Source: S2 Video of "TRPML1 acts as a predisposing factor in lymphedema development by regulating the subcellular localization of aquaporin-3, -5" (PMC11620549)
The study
The authors work with cultured human lymphatic endothelial cells (HLECs) and a mouse tail model of lymphedema. In the cells they activate or inhibit TRPML1 with drugs and ask whether this affects aquaporin-3 and -5 and the passage of water across the cell membrane.

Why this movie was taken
It is one of five matching movies, one per treatment (untreated, ML-SA1, ML-SI1, both drugs, bafilomycin A1). This one shows HLECs loaded with Calcein-AM (green dye in the cells, used by the authors to follow membrane water permeability), then treated with the TRPML1 agonist ML-SA1 (30 µM, 30 min). A hypotonic stimulus was applied almost at the start of recording. Single panel, inverted fluorescence microscope, 400×. Images were taken every 1 s, for 7.5 min according to the methods, and compiled into a 15 s video; the exact real time per video frame is not stated. No clock or scale bar is visible in the first and last frames.

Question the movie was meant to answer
How does calcein fluorescence in ML-SA1-treated cells behave over time under hypotonic stimulation, and where in the cells?

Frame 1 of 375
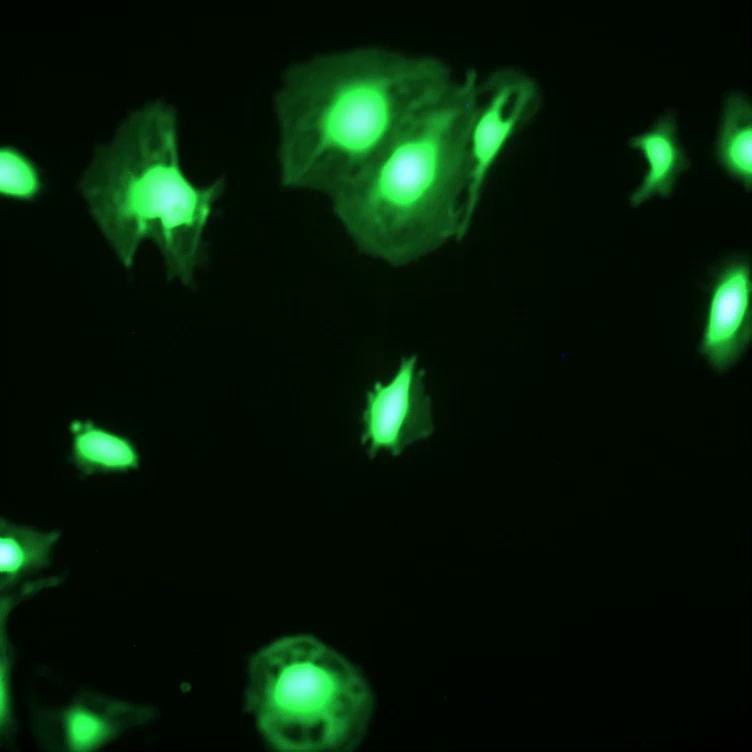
These human lymphatic endothelial cells belong to the cell type that lines lymphatic vessels, where fluid crosses the wall both between and through cells. Water crosses their plasma membrane slowly through lipid and faster through aquaporins, here AQP3 and AQP5. ML-SA1 should have opened TRPML1, which releases Ca2+ from lysosomes; in brain endothelial cells it raises cytosolic Ca2+ (PMC11224436), but calcein does not report that here. Cytosolic esterases have cleaved Calcein-AM into charged calcein, which intact membranes retain. When the medium turns hypotonic, water should enter and swell the cells. In standard assays calcein then brightens, because water dilutes the proteins and salts that quench it (PMC10500071); bleaching or leakage pulls the other way, so brightness reports water flux only indirectly.

At this starting point, every visible cell still holds dye, so the cells have active esterases and largely intact membranes. Calcein is brightest over the nucleus and the thick cytoplasm around it and faint in the flat lamellae, mainly because widefield light sums through cell depth; saturated centres could hide small early changes. The cells are sparse and varied: two broad neighbours touch, while others are compact with spikes or small round blebs, probably partly retracted. One rounded cell has dark, dye-excluding areas around its nucleus, possibly vacuoles. A single frame cannot show whether swelling has begun.

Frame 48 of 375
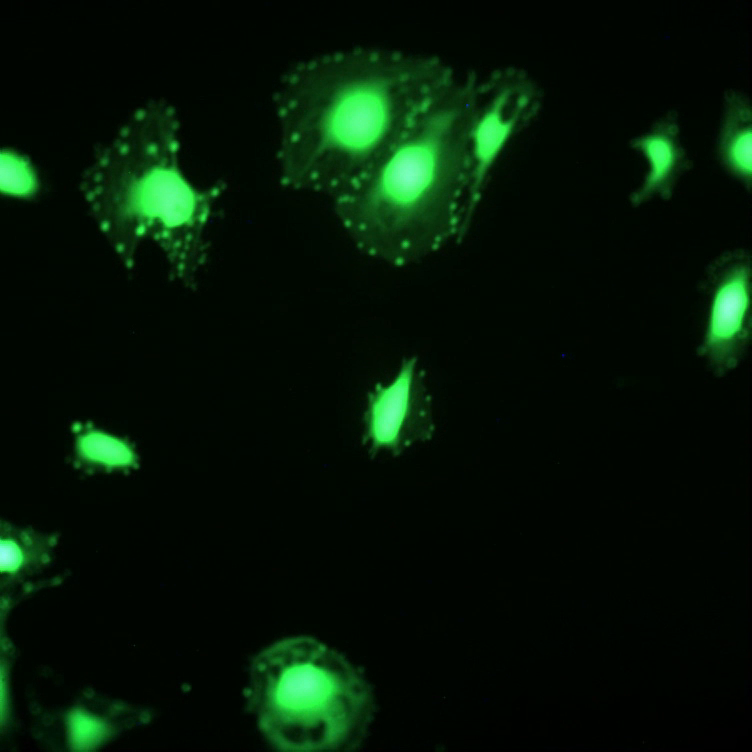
The cells are now probably swelling as water enters. Calcein fades by almost a fifth over the first 20–25 frames, then the fade pauses and thin regions brighten by a few per cent until about frame 34, which fits water relieving the dye's quenching. From frame 31 the spiky cell's lamella, then the rims of the broad neighbours and compact cells, form calcein-filled dots; the rounded cell follows from about frame 41. Many first look like faint rings, probably because they lie off the focal plane, and fill in as focus sharpens near frame 39. The dots are most likely blebs: pressure lifts membrane off the actin cortex and cytosol flows in. A bleb is thicker than the lamella, so it looks brighter without more concentrated dye. Calcein-loaded vesicles are less likely, given this near-synchronous onset along the edges.

The outlines barely spread, so adhesions probably hold the footprint and any swelling goes upward; hypotonic CHO cells likewise bleb within a minute on an unchanged footprint (PMC7750460). The matching untreated movie fades early too, so that fade is probably bleaching or dye loss, but shows neither pause nor burst. This is compatible with an ML-SA1 effect, but one field per treatment cannot establish it.

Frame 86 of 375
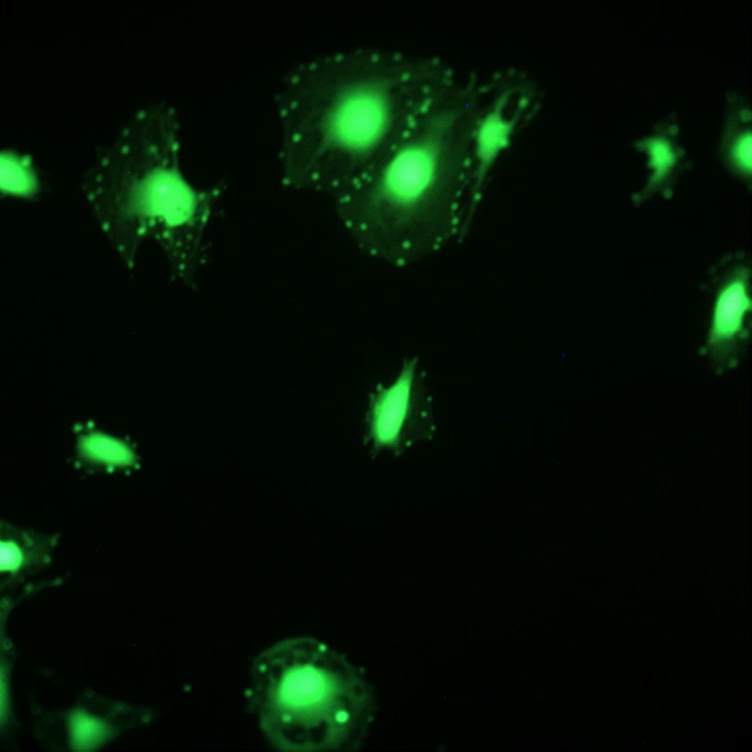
The cells finish forming dots and enter a slower phase. Until about frame 60 the calcein-filled dots keep brightening and enlarging, most clearly in the compact cells and the rounded cell, which lag behind the spiky cell and broad neighbours. After that the dots hold their positions and dim roughly in step with the lamella around them. If they are blebs, they have stopped expanding without clearly retracting, perhaps because pressure has eased or a new actin cortex holds them. Such fixed dots could also be pockets of cytosol left as the lamella thinned, so the bleb reading is less secure than before.

Changes now reach the cell bodies. The rounded cell abruptly gains a bright, round dot beside its dark vacuole-like areas near frame 51, and it persists. Two dye-excluding spots become clear in the spiky cell's perinuclear region: the larger lies where a faint dim patch was already present in the first frame, so falling saturation or focus may simply reveal it, while the smaller is first seen near frame 70. Rounded bulges scallop the edges of two compact cells and leave dark notches between them.

Perinuclear calcein keeps fading gradually across the cells. Bleaching and slow dye loss fit, and retained dye argues against widespread lysis.

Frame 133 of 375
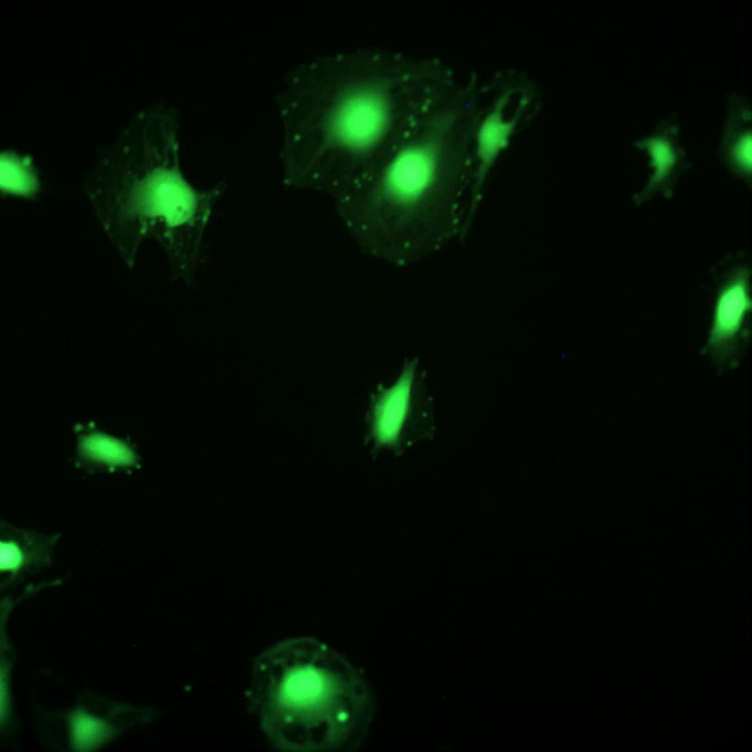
The cells are now losing their calcein-filled dots, probably because the blebs are slowly deflating. Dots in the spiky cell's outer lamella fade almost completely, while those along the broad neighbours shrink to fine points without changing position; in both, the dots dim faster than the lamella beneath. In other cells, actin and myosin II reassemble under a bleb and pull it back over one to two minutes (PMC4632591), and hypotonic CHO cells retract their blebs within five (PMC7750460). This interval lasts about 20 s if every image was kept at one per second, or about a minute if the video spans the full 7.5 min. Regulatory volume decrease, in which K⁺ and Cl⁻ leave and water follows, could also lower pressure, but neither process is visible here.

Fading alone can make dots look smaller, yet uniform bleaching would not explain why the spiky cell loses its dots sooner than its neighbours. The rounded cell's large dot also shrinks, to about half its earlier area, though it stays bright; its vacuole-like areas and the spiky cell's dark perinuclear spots persist. Calcein keeps dimming gradually in cell bodies and lamellae, with steady outlines, so it shows no sign of volume recovery.

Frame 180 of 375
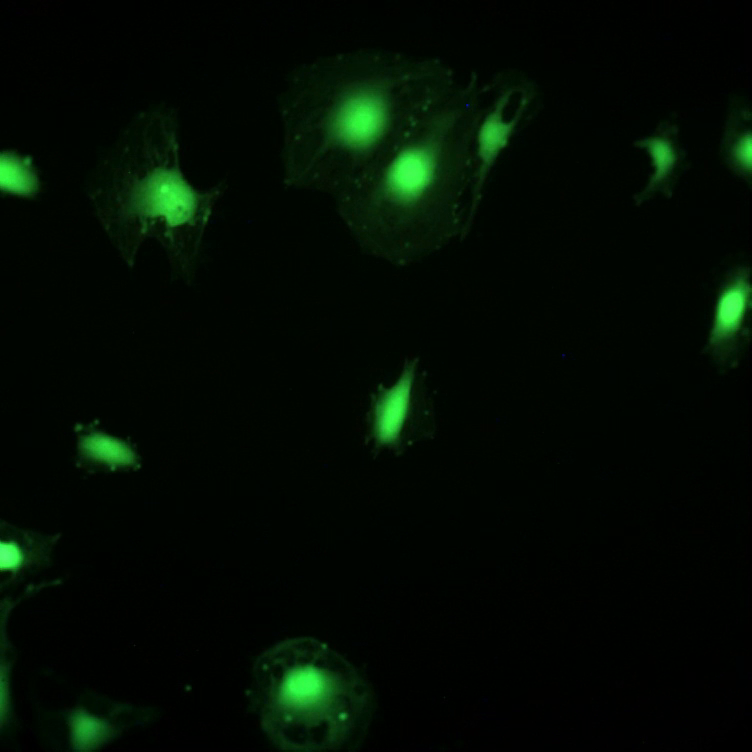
The cells continue the slow decline seen in the last interval: the rounded cell's large calcein-filled dot keeps shrinking and now dims clearly. Its vacuole-like dark areas keep their shape, so dye-filled and dye-excluding structures behave differently. If the dots are blebs, most are probably still emptying back into the cell. The broad neighbours' peripheral dots fade in place to faint points, while the compact cells keep theirs along the rim longer, perhaps because these hold more cytosol. One dot on the compact cell that already carried blebs behaves differently: from about frame 140 it begins to creep along and away from its rim site, so this bleb may be loosening or pinching off.

Calcein also fades gradually over nuclei and lamellae, with no sudden loss in any cell and no change in outline. Membranes therefore still retain dye, and bleaching or slow leakage could each contribute. In the spiky cell, a small bright spot now stands out in the perinuclear region away from the persistent dark ones. It was already faintly visible through the glare in the previous intervals, so it is probably a nucleolus or thicker cytoplasm revealed as saturation falls rather than a newly formed structure.

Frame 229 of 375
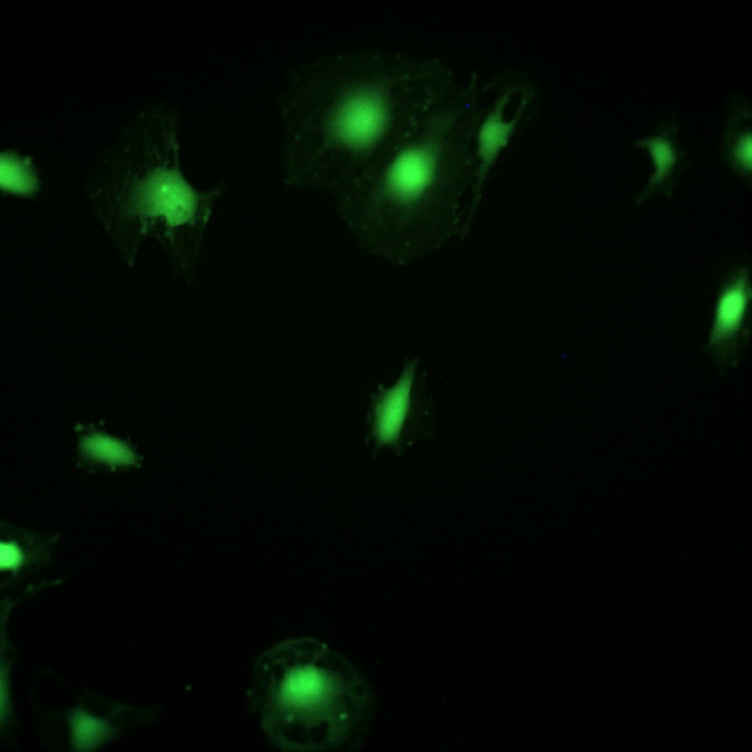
The cells seem to have reached a nearly stable shape: outlines, vacuole-like areas in the rounded cell and dark spots in the spiky cell all hold, and no new burst of dots follows. The remaining calcein-filled dots mostly fade in place, including the rounded cell's large one, while the compact cells still keep theirs along the rim. Their contrast against the lamella is levelling off, so any blebs are emptying very slowly or have stopped, with dye loss alone dimming them. The exception is the dot creeping away from the compact cell with blebs, which now sits just clear of its rim, like a stretched or released bleb.

Calcein declines smoothly in nuclear regions and lamellae alike. Swelling is unlikely to cause this: widefield light sums the dye through the cell's depth, so upward swelling over a fixed footprint should dim it little, and relief of quenching should brighten it. Bleaching under repeated exposure, or slow export of calcein, is likelier, and cells in the matching untreated movie fade at least as much. Volume recovery could be hidden in this fade, so it neither shows nor excludes it.

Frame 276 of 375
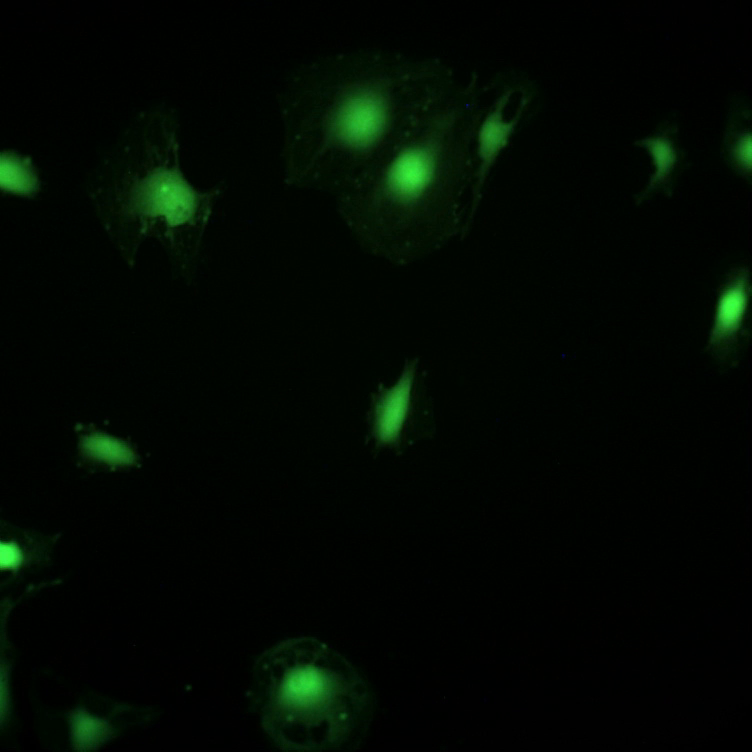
The cells hold a steady shape while calcein keeps falling slowly. No new burst of dots forms, no outline moves, and the rounded cell's vacuole-like areas and the spiky cell's dark spots persist. The early burst of membrane remodelling is therefore over, and the cells show no visible return toward their starting shape.

The compact cells still carry calcein-filled dots at fixed sites along the rim, and the broad neighbours keep faint ones. These have lasted about a minute and a half if images were kept at one per second, or over four minutes if the video spans the full 7.5 min; only the longer estimate would exceed the usual bleb cycle in other cells. The survivors may be stalled blebs, or cytosol pockets pinned at adhesions or retraction fibres. The compact cell with blebs shows something else: one dot continues to drift outward, and a second, at its tip, now leaves the rim. Both are probably blebs on thin tethers or released as vesicles.

Cell bodies and lamellae dim together without any abrupt loss, so bleaching or slow dye export remains likelier than membrane rupture. The brightest perinuclear areas seem to contract as they fall below saturation, which need not mean that nuclei or cells are shrinking.

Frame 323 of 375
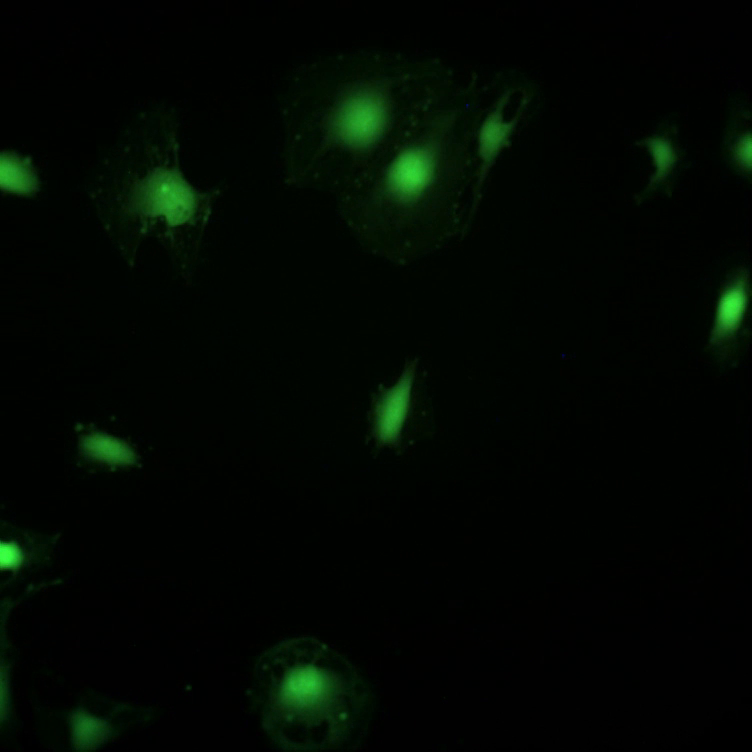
The cells remain in the late, quiet phase: they lose calcein signal slowly and change shape very little. Outlines, the rounded cell's vacuole-like areas and the spiky cell's dark spots all hold, and no new burst of dots appears. The two dots beside the compact cell with blebs keep drifting outward, the first by about a tenth of that cell's length in this interval, while a larger bleb next to it stays put. Such slow, separate movement fits loosely tethered blebs or released vesicles rather than pinned cytosol pockets.

Nuclear regions and lamellae keep dimming smoothly together, which fits bleaching or slow dye export. In other cells, calcein reports osmotic swelling within about a second (PMC2809319) to several seconds (PMC10500071). By any plausible timing of this video, this fading comes too late to report AQP-dependent water permeability, which the early phase would show better. The retained dye still argues against widespread lysis. Nothing here shows volume recovery, though swelling or shrinkage in height would be hard to see.

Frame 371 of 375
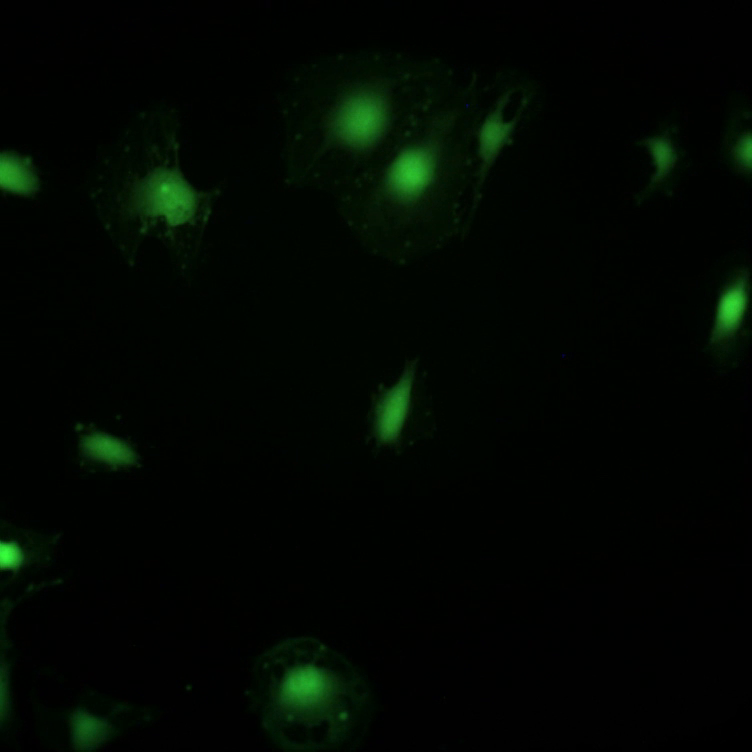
The cells end the recording in the same quiet state: they still hold calcein, keep their footprints and show no visible return to their starting shape. The rounded cell's vacuole-like areas and large dot persist, as do the spiky cell's dark perinuclear spots. The first drifting dot beside the compact cell sits slightly farther out still, and the second has become too faint to follow; most other remaining dots stay fixed.

Nuclear regions and lamellae dim only slightly, with no abrupt loss, so bleaching or slow dye export remains likelier than lysis. Across the movie, then, calcein responds in two ways: an early, brief burst of dots along thin margins, probably osmotic blebbing and accompanied by a short pause in the fade, and a slow fade everywhere. The fade occurs in all five matching movies, whereas the field-wide burst occurs only in this one. All five were meant to be hypotonic, so this difference fits an effect of ML-SA1, but a single field per treatment, possible differences in how the solution was added, and the lack of an isotonic recording leave this open. AQP3 or AQP5 activity is not seen directly.

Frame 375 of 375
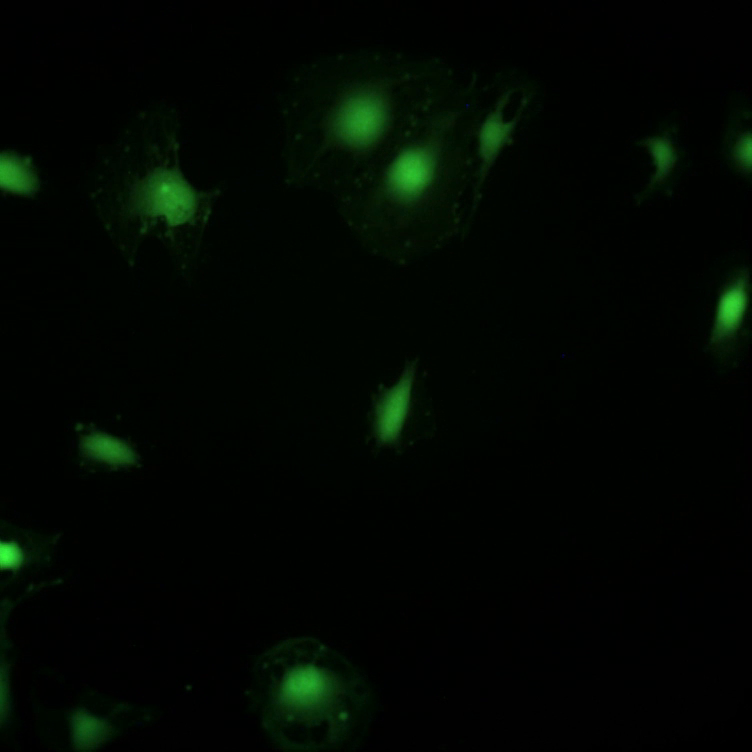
The cells did not visibly change over these last few frames, two to five seconds depending on how the images were compiled. They hold their outlines, and the remaining calcein-filled dots, the rounded cell's vacuole-like areas and the spiky cell's dark perinuclear spots all stay in place. Any further dimming is no larger than the flicker between neighbouring frames. Such stability means that fast water entry is probably long over and that membranes still retain dye, although a slow change in cell height would not show in so short an interval.

The burst of dots remains the most likely osmotic response. Its early timing fits swelling, but without a matching isotonic recording, light stress or the disturbance of adding solution could also cause blebbing.

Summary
Lymphatic endothelial cells take up water through membrane lipid and, faster, through aquaporins when the medium turns hypotonic. Calcein, trapped by intact membranes, shows dye distribution and cell shape but measures water flux only indirectly. The 375 frames hold about 150 distinct images, so the video covers 2.5 min if all images were kept at one per second, or up to the stated 7.5 min if some were dropped; both ends are given.

The ML-SA1-treated cells faded by almost a fifth in the first 20–25 frames, then the fade paused and thin regions brightened by a few per cent until about frame 34. From frame 31 (12–37 s) nearly all cells formed calcein-filled dots, mostly along thin margins. The dots are probably blebs raised by swelling. They brightened until about frame 60 (24–72 s), held their sites, and from about frame 86 to 180 (0.6–1.7 to 1.2–3.6 min) faded faster than the lamella beneath, so they probably emptied. Later they only dimmed with the rest, and some persisted to the end. Two dots drifted away from one compact cell. Calcein never fell suddenly, so widespread lysis is unlikely. Footprints barely changed; height, and therefore volume recovery, could not be judged.

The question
The movie answers the descriptive question clearly. Calcein fluorescence fell overall, to about a fifth of its start, with a short pause around frames 24–36 and a transient local rise at the dots, which were most prominent near frame 60 and much weaker by frame 229. Nuclear and perinuclear regions stayed brightest to frame 375, though saturation hides part of their early loss.

It answers the water-permeability question only partly. The pause and the dots fit swelling, but the long fade goes against the brightening expected from water entry and also occurs in the untreated cells, so bleaching or dye export is likelier. The untreated, ML-SI1, ML-SA1+ML-SI1 and bafilomycin movies show no comparable burst; only the ML-SI1 cells gain a few dots later. This is suggestive of an ML-SA1 effect, but there is one field per treatment, no isotonic control, and nothing that reports AQP3 or AQP5.

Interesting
1. The dots line both the free edges and the shared border of the broad neighbours, and many keep their sites. Weak membrane–cortex attachment or focal adhesions could set these sites. I am fairly sure of the pattern, unsure of the cause. Imaging F-actin, ezrin, paxillin and a membrane dye together would test this.

2. Two dark perinuclear spots become clear in the spiky cell by frame 86 and last to frame 375. The larger is a faint dim patch already in frame 1, so only the smaller, first seen near frame 70, may be new; the rounded cell's dark areas are there from the start. They could be swollen endolysosomes, perhaps linked to TRPML1, or other water-filled vacuoles. Confidence is low; LAMP1 labelling, preloaded dextran and unsaturated imaging would help.

3. Beside the compact cell with small blebs, one dot leaves its site from about frame 140 and travels roughly 40% of the cell's length by the end; a second follows from about frame 250, while a larger bleb stays fixed. They could be tethered blebs or released vesicles. Movement is clear, identity is not; high-resolution membrane imaging would show any tether, and bleaching a dot would test whether calcein refills it from the cell.

